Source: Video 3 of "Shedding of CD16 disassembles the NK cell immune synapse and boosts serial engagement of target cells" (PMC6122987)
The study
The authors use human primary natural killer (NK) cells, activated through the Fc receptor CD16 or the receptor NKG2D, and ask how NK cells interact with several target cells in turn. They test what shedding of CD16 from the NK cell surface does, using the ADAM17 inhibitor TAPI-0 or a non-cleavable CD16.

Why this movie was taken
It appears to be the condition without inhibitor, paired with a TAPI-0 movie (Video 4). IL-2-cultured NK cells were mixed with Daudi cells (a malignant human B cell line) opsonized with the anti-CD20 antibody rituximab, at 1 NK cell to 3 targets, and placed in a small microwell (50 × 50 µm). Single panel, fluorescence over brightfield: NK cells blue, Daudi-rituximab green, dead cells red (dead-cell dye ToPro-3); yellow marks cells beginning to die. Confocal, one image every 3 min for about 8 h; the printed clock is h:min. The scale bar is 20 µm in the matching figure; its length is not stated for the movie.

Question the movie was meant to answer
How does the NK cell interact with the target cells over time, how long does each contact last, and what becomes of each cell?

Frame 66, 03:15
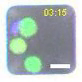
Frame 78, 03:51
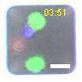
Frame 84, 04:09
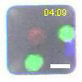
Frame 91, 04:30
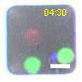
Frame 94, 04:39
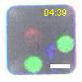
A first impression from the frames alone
One NK cell appears to produce two different death courses in its two targets. Seen: the second target takes on the early-death tint without shrinking, then loses all target label within one 3-min step and leaves a ToPro-3-positive remnant. The first target is tinted from about 06:48, levels off near 07:15, is smaller than it was early on, and still holds its target label at 07:57, about 70 min later. Established: perforin-driven membrane failure is lytic and fast, while granzyme or death-receptor apoptosis is slower and involves shrinkage. NK cells are reported to move from granule-based to death-receptor killing over successive kills. Inference: the two targets may have received different kinds or strengths of hit. Sublethal perforin damage, or spontaneous or antibody-driven death of the first target, would also fit.

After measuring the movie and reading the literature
Two dying targets, but not two killing modes
Two cancer cells in this well decline along different-looking courses, but both pass through the same early-dying colour and the film ends before the slower one's fate is known, so it does not show that one killer cell used two ways to kill.

The claim needs tests that this movie cannot give: wells without NK cells, granzyme and caspase-8 reporters, pathway blockade and a longer recording. What can be judged is one NK cell with three targets, of which one ruptured, one became tinted and stayed intact, and one stayed green.

The visible events are real. The second target is yellow from 03:15, keeps its size, loses its label between frames 77 and 78 and leaves a red remnant. The first target turns yellow at 06:48, levels off by about 07:10 and still holds its label when the file ends. It is smaller than early on, but much of that shrinkage came hours before the tint; about 20% came with it, while the third target did not shrink.

Both declining cells pass through the same yellow stage that the authors call early dying. The second held it at least 33 minutes in focus, and possibly about an hour, before an abrupt end. The first was watched in it for 70 minutes. One course is complete and the other is cut off. Against this simple reading, the first target plateaued at a weaker tint, outlasted the second and shrank. A different course is therefore possible, but the mechanism behind it is untested. Its tint also begins about two hours after the NK cell left, so delayed injury and unrelated decline are both open.

I first read the second target as failing before contact. A background check did not uphold that firmly: the upper-left corner is bright, the other target reddened there too, and away from the corner the second lost most of its excess. A weak early decline remains possible. Its strong tint follows contact at about 02:03, and rupture came about 108 minutes after contact, within the paper's range.

Unlike courses in one well are ordinary. In Video 4 one target swells and loses label over about 12 minutes and another in one step. NK microwell work found near-instant and gradual label loss in 117 kills and proposed two mechanisms; a later anti-CD20 study asked whether mechanism varies between kills. Nothing established is added here.

Fig. 7B shows this well but stops at 315 min, before the late tint. One side point: its yellow arrow is on the large NK-bound cell at 0 min and on the small cell at 126 min, which frames 36-46 track as different cells. The cell called first target killed appears to be the second contacted. That concerns one example panel, not the pooled data. I put two mechanisms from one NK cell at about 10%.

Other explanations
1. Two mechanisms from one NK cell (granule/perforin and death receptor). For: abrupt label loss against tint plateau with modest shrinkage. Against: both have a long tinted stage; the earlier-engaged target declines last, opposite to a simple granule-first order; no reporter. About 12%.
2. Delayed or sublethal NK injury of the first target. For: hours of contact (00:00 to about 04:36). Against: tint starts about 2 h 10 min after detachment; NK gap mostly over 4 px from 05:06 (3.6 px at frame 109), contact not seen, thin processes not resolved. About 45% as cause of its tint; overlaps the best explanation.
3. Spontaneous, rituximab-driven or imaging-related decline of the first target. Against: 0 of 1 untinted neighbour (third target) shows it; the NK cell spent hours near or touching that neighbour. About 35%.
4. Second target damaged before visible contact. For: smallest at the start, slow red rise. Against: corner brightness and the fall in red off the corner. The NK-gap measure is far through frame 41 except 4.4 and 5.3 px at frames 2 and 7, probably colour fringe at the well edge. About 30%.
5. Display artefact for the main tints (bleaching, corner light, compression). Corner light explains much of the early tint of the second, but not 198-214 at 03:15 onward or the first's rise at 06:48, which happen at near-constant positions. Below 5% for those.

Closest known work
Nearest: PMC2980494 (opened, passages): calcein loss from targets killed by NK cells in microwells has two patterns, near-instant (about 30% of 117 kills, swelling and bursting) or partial then slow (about half blebbing); two mechanisms or differing NK efficiency proposed. Same: microwells, label-loss kinetics, two courses. Differs: not shown as two targets of one NK cell in the passage read; no ToPro-3 tint stage there.
PMC8008054 (opened, passages): same lab-style assay with anti-CD20; kills from 12 min to almost 3 h; some NK cells kill the first target fast and a second slowly; asks whether mechanism changes between interactions. Same idea, more events.
PMC4820656 (opened, passages): 5-7% of targets dead at time zero, a few percent spontaneous death (other target cells).
PMC6092488 (opened, passages): reporters that would make the test.
PMC1828617 (title and abstract opening only). Prager 2019 seen only as a cited title.
Left as new: only a single unresolved example of both courses beside one tracked NK cell.

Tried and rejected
Withdrawn: my first draft's firm claim that the second target was already failing before contact, and its match between the first target's plateau and the second's colour at 01:30-02:00; both are confounded by the bright corner and by dimming of the reference cell. Also against that draft: red minus blue rose in the first target too before contact (-2 to +10; second -4 to +23). Rejected: raw tracker identities in frames 66-77 (swapped); shrinkage alone as an apoptosis mark (mostly pre-tint). Matched-position comparison gave 0 pairs, so it is no test. Video 4 is not a clean control (drug, three targets clustered early). Literature searches 21-23, 25, 26, 30 gave no closer match.

